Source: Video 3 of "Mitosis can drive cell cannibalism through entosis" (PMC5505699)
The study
The authors study entosis, a process in which one live epithelial cell can be taken up whole by another (a cell-in-cell structure). It is usually studied in cells detached from their matrix. They test what the small GTPase Cdc42 does in it, in human epithelial cell lines grown in suspension or attached to a dish.

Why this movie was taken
It is one of several long timelapse recordings of attached 16HBE human bronchial epithelial cells depleted of Cdc42 by RNA interference, made to follow the behaviour of individual live cells and their neighbours. Single panel, widefield DIC (transmitted light, grey); no fluorescent marker is shown. The numbers 1 (white) and 2 (yellow) in the first frame mark two cells the authors chose to follow. The methods give one image every 8 min; the printed clock (hr:min) runs from 00:00 to 13:20. No scale bar is visible in the two frames checked. The file repeats frames (428 frames, about 102 distinct).

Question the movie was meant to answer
What do cells 1 and 2 do over time, and how do their shapes and positions relative to each other and to neighbouring cells change, if at all?

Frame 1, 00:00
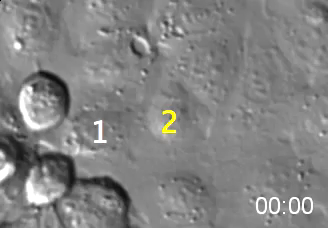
These human bronchial epithelial cells normally grow as an attached sheet, with integrins holding each cell to the dish and E-cadherin junctions, backed by actin and myosin, holding it to its neighbours. A cell's shape reflects the balance between these adhesions and its cortical tension. Cdc42 helps set that balance by organising actin, polarity, junctions and, in dividing epithelia, spindle orientation; here RNA interference has depleted it. In entosis as known from suspended cells, matrix detachment leaves cadherin adhesion and Rho-driven contractility to pull one live cell into another. The question is whether attached cells lacking Cdc42 change shape or partners in a comparable way, perhaps when they round up for division.

At the start, cells 1 and 2 are both spread and firmly attached: they are so thin that DIC shows little relief, only scattered granules, and their shared border is hard to trace. Neither is visibly rounded or enclosed by the other. Beside cell 1, several neighbours are rounded or thick, with steep edges, so adhesion and tension already differ across this small area. Those round cells could be in mitosis, poorly attached or dying; with no chromosome or membrane marker, one frame cannot decide, nor show whether any lies inside another cell.

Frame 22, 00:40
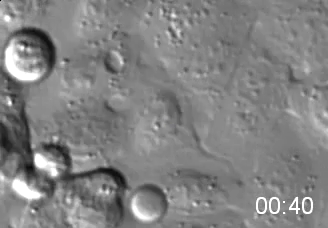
Cells 1 and 2 keep their hold on the dish while their rounded neighbours rearrange within minutes. Both stay flat through 00:40 and neither rounds up nor enters the other. Cell 2 gains a clearer curved margin on the side away from cell 1, with a sinuous edge continuing beyond it, probably membrane ruffling or slight local thickening.

The large round cell near cell 1 is losing anchorage: thin strands and a pointed corner tie it to its surroundings until about 00:32, then it is smooth, nearly spherical and farther away. Cortical contraction could pull it off its last adhesions, as in mitotic rounding or detachment.

In the cluster below, one apparently rounded body at 00:24 is two by 00:32, and one has a knobbly, bleb-like edge at 00:40. Cytokinesis fits this speed, but two overlapping cells sliding apart is also possible, since two outlines already seemed to overlap at 00:08–00:16. A smooth, featureless sphere arriving beside the thick cell is probably a swollen or detached cell, or a large bleb.

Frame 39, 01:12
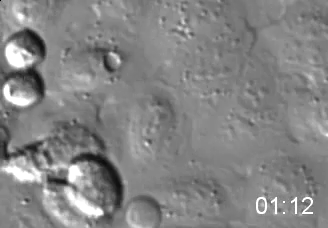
The large round cell beside cell 1 divides, so its earlier loss of anchorage is now best read as mitotic rounding. It is still one sphere at 00:56, cleaved in two by 01:04, and a pair of abutting round daughters at 01:12. An actomyosin ring probably drove this fast furrowing. Both daughters lie side by side across the dish, so this cell could still complete cytokinesis roughly in the plane of the sheet, and neither daughter has respread.

Cell 1 begins to leave its flat state. The small round body between it and the cluster loses its steep outline by 00:56, and by 01:04 cell 1 stands out as a granular dome with a traceable edge, steeper still at 01:12. Retraction of its margins under rising cortical tension is probable; early mitotic entry or crowding by the cluster could start it. The adjoining thick cell also draws up into a steep, rounded mass by 01:12.

Cell 2 stays attached. Its sinuous edge fades by 01:04, which favours a transient ruffle, while the curved outline around its granular centre softens but persists, possibly marking the thicker nuclear region.

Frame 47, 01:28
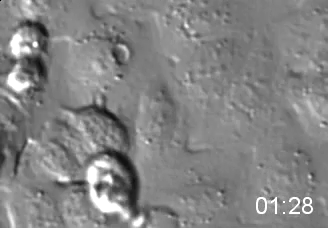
Cell 1 continues to thicken and narrow its hold on the dish, while the smaller body against it reattaches. At 01:20 both are raised and angular, on either side of a straight border. By 01:28 the smaller one is low and spreading, as a daughter of the possible division around 00:32 would, though its lineage is not traceable. Cell 1 keeps a steep edge on the side facing cell 2 and fine projections where it meets its other neighbour, probably adhesions or retraction fibres that hold as its cortex tightens.

The adjoining rounded cell stays tall, still tethered by a thin strand, while its interior turns coarsely uneven and a small knob forms at its base. Blebbing, vacuoles, mitosis or overlap with another cell could all explain this; no complete inner cell outline shows. The smooth sphere beside it fades to a faint arc, so it probably flattened, burst or drifted out of focus.

The two daughters of the first division remain together, and at 01:28 they look smaller and lumpier, perhaps from surface blebbing before respreading. Cell 2 stays low beside cell 1.

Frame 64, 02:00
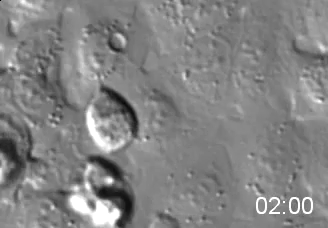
Cell 1 pulls itself up from the dish. By 01:44 it contracts from a broad granular body into a steep-sided ovoid, held at its tip to a flat neighbour that carries a small refractile vesicle. The smooth ridge along that neighbour is probably its margin, drawn up by the shared attachment. Mitotic rounding is likely, though partial detachment would look similar. Cell 2 stays low and attached right beside it, so the two now differ sharply in shape and probably in tension.

The two daughters of the earlier division re-establish adhesion quickly: still round at 01:36, they are mostly flattened by 01:52 and spread and granular at 02:00. Cortical tension probably falls as mitosis ends and integrin contacts reform, so Cdc42 depletion has not stopped this pair from respreading. The small body next to cell 1 also flattens until its probable nucleus shows.

The tall cell shows a curved rim nested within its outline from 01:36 to 01:52, then two lobes with a deep cleft at 02:00. A cell inside another, two overlapping cells, a large bleb or a division could each produce this.

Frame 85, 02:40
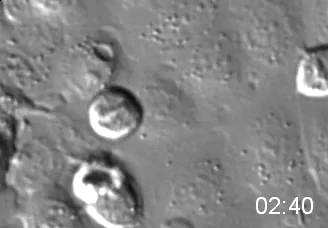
Cell 1 is now most likely in mitotic rounding. It loses its pointed attachment and becomes almost spherical by 02:08–02:16, then holds that shape. A slanting band crosses its interior by 02:40, possibly aligning chromosomes, although no furrow has formed and DIC alone cannot identify DNA. Cell 2 remains spread with a low dome directly beside it, so a tense round cell now abuts a flatter, anchored one. Work on adherent bronchial cells links Cdc42 loss to excess RhoA activity in metaphase and to entosis (PMC10907354), but neither RhoA nor uptake is seen here.

The tall cell is remodelling instead. Its two lobes are still distinct at 02:08 but draw into one compact mass by 02:24, with a bright rim around a dark hollow. It then lengthens, with a granular part extending from one side at 02:40. Closure of the cleft argues against a completed division; a bleb being retracted, a large vacuole or one cell pressing into another could explain it.

Far from this cluster, another cell contracts from a low, spread shape into a steep, angular body, probably through rising cortical tension.

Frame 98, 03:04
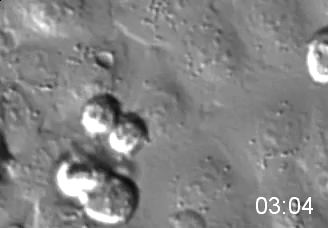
Cell 1 completes the mitosis its rounding suggested. It stays spherical through 02:56, and by 03:04 it has cleaved into two abutting, still-rounded daughters. They separate at roughly right angles to the band that crossed the cell from 02:40 to 02:56, which strongly supports that band being a metaphase plate and rules out simple detachment. The slow step is the wait in mitosis, about 50 min as a sphere and probably spent on chromosome attachment; actomyosin furrowing then takes 8 min or less. Both daughters lie side by side across the dish, so this is a second roughly in-plane division despite Cdc42 depletion. One daughter lies nearer cell 2, which stays low and attached beside the pair; neither is inside it.

The tall mass separates again into two parts: its granular extension rounds into a distinct lobe, with a notch deepening by 02:56, while the other lobe keeps its dark hollow. Two closely pressed cells now seem likelier than one bleb, but neither clearly encloses the other.

The distant angular cell becomes smoothly rounded, probably entering mitosis or loosening its adhesion.

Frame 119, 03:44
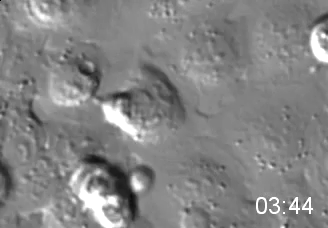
Cell 1's daughters are moving into cell 2 rather than respreading. They remain paired spheres until 03:20. At 03:28 the cleft between them shallows as they press against cell 2, whose curved far margin rises beyond them. By 03:36 the leading daughter has lost its steep outline within cell 2's dome, and curved arcs nest inside that dome at 03:44, while the trailing part still stands out as a steep ridge tapering to a point. This fits entosis after mitosis: contractile, weakly attached daughters entering a flatter, anchored neighbour, probably through cadherin contact and Rho-driven tension. One daughter sliding under or over cell 2 would look similar at this stage.

The point is tied to the separate vesicle-bearing neighbour, which thickens into a low dome by 03:44. It joins the pair's outer end, not the cleft between daughters, so it is probably an adhesion tether rather than a midbody bridge.

The tall mass loses its notch again by 03:28, favouring repeated contractile remodelling. A smooth sphere enlarges against its side from 03:20, probably a bleb driven by cortical pressure. Rims inside this mass may be defocus.

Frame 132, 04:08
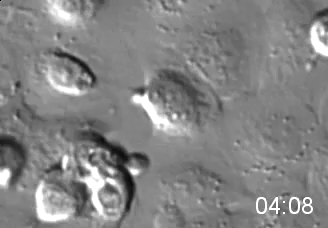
Entry into cell 2 advances until little of cell 1's progeny remains exposed. The steep shadowed edge of the trailing daughter shrinks steadily and by 04:08 is reduced to a short knob on a broad granular dome, with cell 2's thin margin extending past it. Cortical contraction of the entering cell could squeeze it inward while cadherin contacts hold it to the host; host membrane spreading over it may help. The fine strand to the vesicle-bearing neighbour stretches through 04:00 and is gone by 04:08, probably a snapped adhesion tether, which removes one of the last anchors outside cell 2. No daughter is seen respreading elsewhere, so both may be entering, but their separate outlines are lost. The neighbour itself tightens into a steep oval.

In the cluster, a low granular cell beside the tall mass rounds up from 03:52, probably through cortical contraction. Inside the mass, an oval outline persists from 03:52 and sharpens; an internalised cell, a vacuole or overlap would fit. The attached sphere has lasted over 45 minutes, too long for an ordinary retracting bleb; it may be a stalled bleb or cell fragment.

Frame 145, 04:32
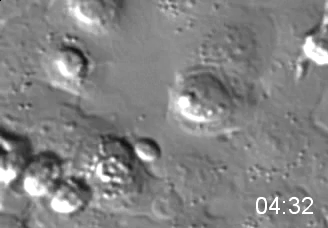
Cell 2 closes around what it has taken in. The last knob of cell 1's progeny sinks into the dome by 04:24, and by 04:32 cell 2's thin skirt runs round the raised centre. Its host adhesion is therefore maintained, and probably extended, while the engulfed material loses direct contact with the outside. Optical overlap still hides whether one or two daughters lie within and whether the vacuole has sealed.

A third cell divides in the plane of the sheet. The cell that had begun rounding beside the tall mass tightens into a near-perfect sphere by 04:24 and is two abutting round daughters by 04:32, so its rounding was mitotic and furrowing again took 8 min or less.

The tall mass relaxes as its neighbour divides: its sharp oval is lost in coarse granules by 04:16, and by 04:32 it lies lower, with a thin margin spreading outward. Such rapid loss favours a vacuole or transient overlap there. The smooth sphere persists at its edge.

The vesicle-bearing neighbour keeps a small steep part above a broadening skirt. The distant round cell abruptly becomes angular and tethered at 04:32; respreading, division or blebbing could explain this.

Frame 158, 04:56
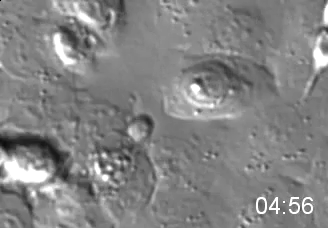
Cell 2 now holds an internal body: nested arcs form inside it by 04:56 while a broad, flat lamella anchors it all round. Its entry was followed from the paired daughters at 03:20, so an engulfed daughter, or both, is the likeliest content rather than a nucleus seen through a tall cell.

The third division's daughters leave mitotic rounding at different times. One is already low and granular by 04:40 while its sister is still spherical; by 04:48 the sister has flattened too. Cortical relaxation and renewed adhesion probably drive this. The large edge cell meanwhile stretches across to the first daughter's place, so by 04:56 that daughter is no longer distinct.

The tall mass completes its collapse into a spread cell, with coarse granules or vacuoles at its centre and a thin lamella bounded by a clear margin; the attached sphere remains.

The vesicle-bearing neighbour, separate from cell 1's lineage, contracts and moves beside another rounded cell, a trailing strand fading behind it. The distant cell shows two rounded lobes at 04:40 and a narrow neck at 04:56, favouring division, though the field edge cuts it off.

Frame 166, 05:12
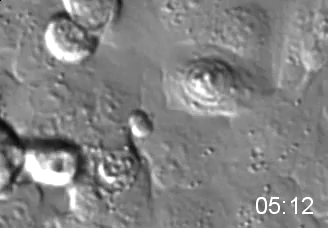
Contraction and spreading run side by side here. The vesicle-bearing neighbour draws its low skirt in by 05:04 and is nearly spherical by 05:12, pressed against another rounded cell. Mitotic rounding is likely, though weak adhesion with high cortical tension would look alike. Both outlines remain separate, so this is contact without visible engulfment.

Cell 2 stays anchored by its broad lamella, and the arcs in its centre sharpen into concentric rings by 05:12. The enclosed body is probably rounding up in its vacuole as it loses contact with the dish, although a tall cell's optics add some of the rings.

The large edge cell retracts its pointed front into a steep block with a dark hollow, possibly a vacuole, while a second rounded body emerges beside it at a narrow waist. Cytokinesis or a neighbour moving in could explain this.

The distant cell flattens quickly into a granular, spread shape by 05:12, as post-mitotic respreading would, though its sister is not visible. The collapsed tall cell's lamella narrows, and the sphere stays at its margin.

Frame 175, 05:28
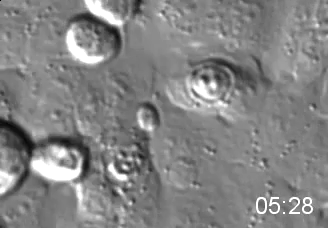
Cortical tension is now winning over attachment in several cells at once. The vesicle-bearing neighbour becomes a complete, smooth, granular sphere by 05:20, its small pointed contact with the dish gone, and mitotic rounding is the likeliest cause. By 05:28 it and the rounded cell beside it have shifted together, touching across a clean, shorter border. Holding together while matrix contact weakens suggests persisting cell-cell adhesion, but neither indents or encloses the other.

Cell 2 partly retracts its lamella between 05:20 and 05:28, and the body it took in gains a nearly complete circular boundary. An inner cell rounding within its vacuole fits this best, given the entry already seen; optical rings around a tall host remain a minor contribution.

The large edge cell relaxes from a block into an oval while its dark hollow persists but changes outline, fitting a deformable vacuole. The body beside it is now a much larger sphere, joined at a narrow contact; such unequal sizes favour a neighbour over a sister from cytokinesis. The small sphere stays attached as the collapsed cell's margin advances.

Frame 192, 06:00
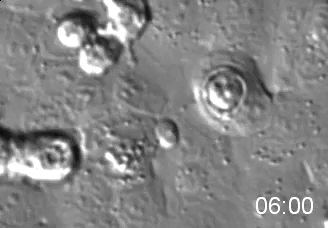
The vesicle-bearing neighbour was in mitosis: it remains a sphere through 05:44, and by 05:52 it has cleaved into two smaller, abutting daughters. The daughters lie side by side across the dish, so this is another in-plane division despite Cdc42 depletion. By 06:00 they are lumpier, and the rounded cell touching them turns angular and gains a thin projection, probably reattaching. These daughters have no contact with cell 2, and neither has been taken up by another cell.

The circular boundary inside cell 2 persists and sharpens as the host shifts and rebuilds a thin skirt around it. Its diameter is now close to that of a small rounded cell, below that of cell 1 at metaphase, and it holds coarse granules. This fits an inner cell, probably a daughter of cell 1, inside an entotic vacuole; whether the second daughter shares it is not resolved.

The large edge cell elongates, and its narrow contact with the sphere broadens until no border is clear by 06:00; pressing together, overlap or early invasion could explain this.

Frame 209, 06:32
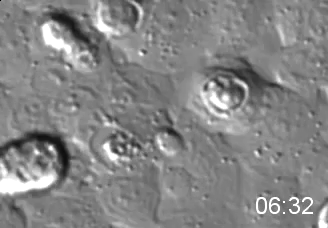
Cell 2 renews its hold on the dish without losing the cell it engulfed. Its outer skirt flattens and draws into a point by 06:32, while the ring keeps its size and coarse contents, as it has for about an hour. A boundary that stays stable while the host changes shape is what a separate cell in a vacuole should give, and no exit or breakdown is seen.

The latest daughters behave unequally. They stay together, but one shrinks to a small knob by 06:16; by 06:32 the pair forms one elongated ridge with a shallow cleft. Blebbing, early respreading or one sliding over the other could explain this. Their neighbour rounds up, loses contact with them by 06:24, then lowers, so cell-cell adhesion there is reversible.

The large edge cell and its attached sphere now form one thick mass. An inner arc at 06:24 fades by 06:32, fitting overlap or transient vacuoles better than stable engulfment.

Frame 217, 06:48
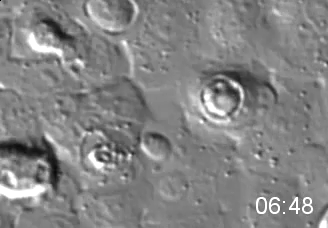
The daughters of the latest division are now respreading one after the other, as cortical tension falls and matrix contacts reform. By 06:40 one has flattened into a thin, angular skirt while its sister is still a round lobe; by 06:48 only a small knob marks the first, and the sister extends its own straight-edged lamella. This favours early respreading over one daughter sliding onto the other, and shows again that daughters can reattach despite Cdc42 depletion.

The large edge cell stays smoothly bulging through 06:40, then within 8 min gains two pointed corners joined by a taut, slightly concave front. New or strengthened adhesions probably hold the corners while actomyosin pulls the margin between them. A small hollow inside could be a vacuole.

In cell 2, the host's point becomes a curved margin while the engulfed body looks rounder, its contents smoother, within a sharply bounded rim. A thin space between inner cell and vacuole wall would give this double edge.

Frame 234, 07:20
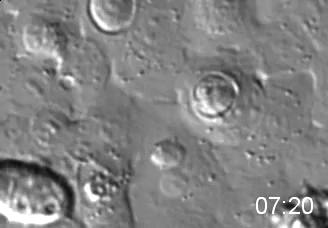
The large edge cell loses the tension-held front I inferred at 06:48: its sharp corner blunts by 07:04, and by 07:20 the whole margin is a smooth convex curve pressing toward the granular, collapsed cell. Releasing corner adhesions would let cortical tension round it; small ring-like hollows inside shift and persist, fitting vacuoles rather than a resolved inner cell.

The long-lived sphere beside the granular cell becomes unevenly textured from 06:56, and a gap opens between them at 07:12–07:20. Independent contents and separation make a stalled bleb less likely and a small cell or detached fragment likelier.

Cell 2 keeps its engulfed body while its outer margin reshapes repeatedly, extending as a broad arc at 07:12. Carrying it for almost three hours since the last exposed knob sank has not stopped the host from protruding and gripping the dish.

The slower daughter of the latest division sinks to a low dome, so its respreading continues. A ragged, coarsely granular body appears at the field edge; blebbing or death is possible.

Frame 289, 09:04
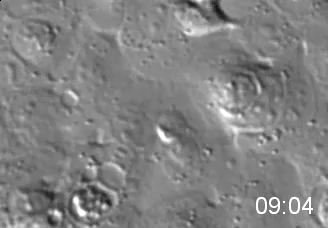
The large edge cell rebuilds its attachment and ends its long contraction. Its smooth bulge holds through 07:36, then sinks from 07:52 as folded, looping margins run ahead of it at 08:08–08:24; by 09:04 little relief remains where it stood. Falling cortical tension and ruffle-led spreading probably drive this, although some of the cell may have moved out of view.

At the opposite margin, a low granular cell rounds up by 08:08, appears as two abutting spheres from 08:32 and has pointed attachments by 09:04. Division followed by quick respreading fits, though the field edge hides part of it.

The engulfed body in cell 2 stays sharply bounded through 08:24, then its rim weakens into shallow arcs by 09:04 as the host broadens. A flatter host, a softer inner cell or a narrower vacuole space would each lower the contrast; the arcs remain in place, so this does not show release or digestion.

The collapsed granular cell contracts around coarse vacuoles, with smooth, bleb-like bodies at its margin, suggesting stress. The sphere that separated from it fades to a low crescent.

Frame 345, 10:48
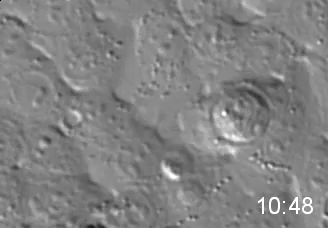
The engulfed body in cell 2 regains a clear boundary. Its weak arcs tighten into concentric rings by 09:20–09:36. By 09:52 they resolve into one oval, granular body with a continuous edge, surrounded by a thin skirt still anchored at pointed corners. It holds through 10:08, then becomes rounder by 10:32 and lower and broader by 10:48. The body is now wider than the ring seen from 06:00 to 08:24, by roughly a quarter at 10:16. Swelling of the inner cell or its vacuole fits, as does spreading of the inner cell against its vacuole wall; a second daughter sharing the space is possible. Granules throughout make a simple fluid vacuole unlikely.

The probable daughters at the opposite margin lose their steep relief by 09:36. Broad, convex lamellae then advance from there toward cell 2, probably through actin-driven spreading into free space, so the sheet is re-covering the dish despite Cdc42 depletion.

The coarsely vacuolated cell stays shrunken without respreading, consistent with degeneration, until it leaves view.

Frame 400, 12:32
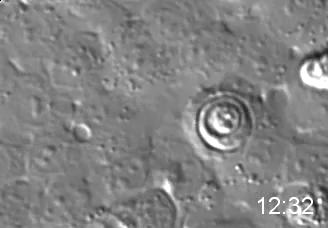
Cell 2 still carries its engulfed body, which now shows a finer internal structure. From 11:20 it separates into two nested boundaries, and from 11:36 through 12:32 a compact round core sits inside a continuous outer rim, all within the thin anchored skirt. The outer rim stays nearly constant in size while the skirt's margins fold and shift, so the enclosed compartment is mechanically separate from the host's edge. Granules lie between core and rim on one side, so that zone is not simply clear vacuole fluid. The core could be the inner cell's nucleus, one daughter pressed against or within another, or a rounded inner cell; without membrane and DNA markers these cannot be separated, nor can viability be judged.

Around it, margins that stood out at 10:48 lose relief, so the sheet is probably closing. A body at the lower edge stays rounded from 11:20 to 11:52, and a low, granular cell lies there at 12:32, fitting mitosis or temporary loss of adhesion. The steep, lobed body appearing at 11:20 is probably a detached, possibly dying cell.

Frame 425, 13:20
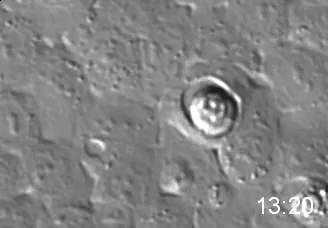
The engulfed body remains inside cell 2 to the end, and a space opens around it. From 12:48 a crescent appears between the outer rim and the granular body, and by 13:20 it is deep on one side, with a corner in the rim, while the body, its core included, lies against the opposite wall. An inner cell pulling away from its vacuole wall, or a vacuole swelling around it, fits this better than a nucleus in host cytoplasm. The body keeps its granules and narrows only slightly, so digestion is not evident; DIC cannot show viability.

The host still grips the dish, its skirt ending in a drawn-out strand at 13:20, while neighbouring margins fold and relax. The bright lobed body leaves view after 12:40, consistent with detachment.

Cell 1 can be followed from flat cell to mitotic sphere to two daughters, and these disappear into cell 2, which then carries an inner body for about nine hours. The order fits mitosis-linked entosis. Whether one or both daughters persist inside is not resolved, and this movie alone does not prove that mitosis or Cdc42 loss caused the uptake.

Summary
Attached epithelial cells balance integrin and cadherin adhesion against actomyosin tension. In this Cdc42-depleted sheet, many cells shift repeatedly between flat and rounded states. Four divisions are seen, cleaved by 01:04, 03:04, 04:32 and 05:52. Each cell rounds up, furrows within one 8-min interval and leaves daughters side by side across the dish. Another division is probable from 08:32.

The 03:04 division is cell 1's, and it ends differently from the others: its daughters press into cell 2 from 03:28 and lose their exposed outline by about 04:24. Cell 2 stays spread, closes a thin skirt around them by 04:32 and shows nested rings by 04:56. A sharp round body lies inside it from about 06:00 to 08:24. Its rim weakens by 09:04, returns wider and granular by 09:52, and encloses a distinct core from 11:36. At 13:20 a crescent-shaped space separates the body from its rim. The body is probably an inner cell in a host vacuole; its viability is unknown. Meanwhile margins spread and neighbouring relief falls, so the rest of the sheet probably closes.

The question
The movie answers it. Cell 1 is flat at 00:00, becomes a dome by 01:04, an ovoid by 01:44 and a mitotic sphere by 02:16, and divides by 03:04 right beside cell 2, which stays low and attached. The daughters then sink into cell 2 between 03:28 and 04:24, leading part first, and cell 2 carries an inner body until 13:20. Cell 2 is the host. No daughter of cell 1 is seen respreading outside, so both probably entered, but two separate inner outlines are never resolved. A companion recording of Cdc42-depleted cells shows a similar order: rounding, division, loss of the daughters' relief at cell 2, then an inner ring.

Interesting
1. Uptake follows cell 1's own mitosis. Published work ties Cdc42 loss to RhoA overactivity in metaphase and to entry of one or both daughters into a neighbour (PMC10907354). Confidence is high for the sequence and low for cause from this movie alone. Use two-colour membranes and a chromatin marker, then block mitotic entry, inhibit ROCK or restore Cdc42.

2. The inner body changes over hours: its rim weakens at 09:04, returns about a quarter wider by 10:16, and a crescent space opens by 13:20. It could be a live cell contracting or moving, a vacuole swelling osmotically, or two daughters rearranging. I am fairly sure of the shape change, not its cause. Use confocal z-stacks with a LAMP1 or LC3 reporter and a viability dye.

3. The daughters of the 01:04 and 05:52 divisions respread, and those of 04:32 flatten within 16 min, whereas cell 1's daughters, which border cell 2, go inside it. Slow reattachment, strong cadherin contact or a softer neighbour could decide the outcome. Confidence is moderate for the contrast, since it rests on one uptake. Compare control and depleted sisters using traction-force, E-cadherin and myosin imaging, scoring their later fate.

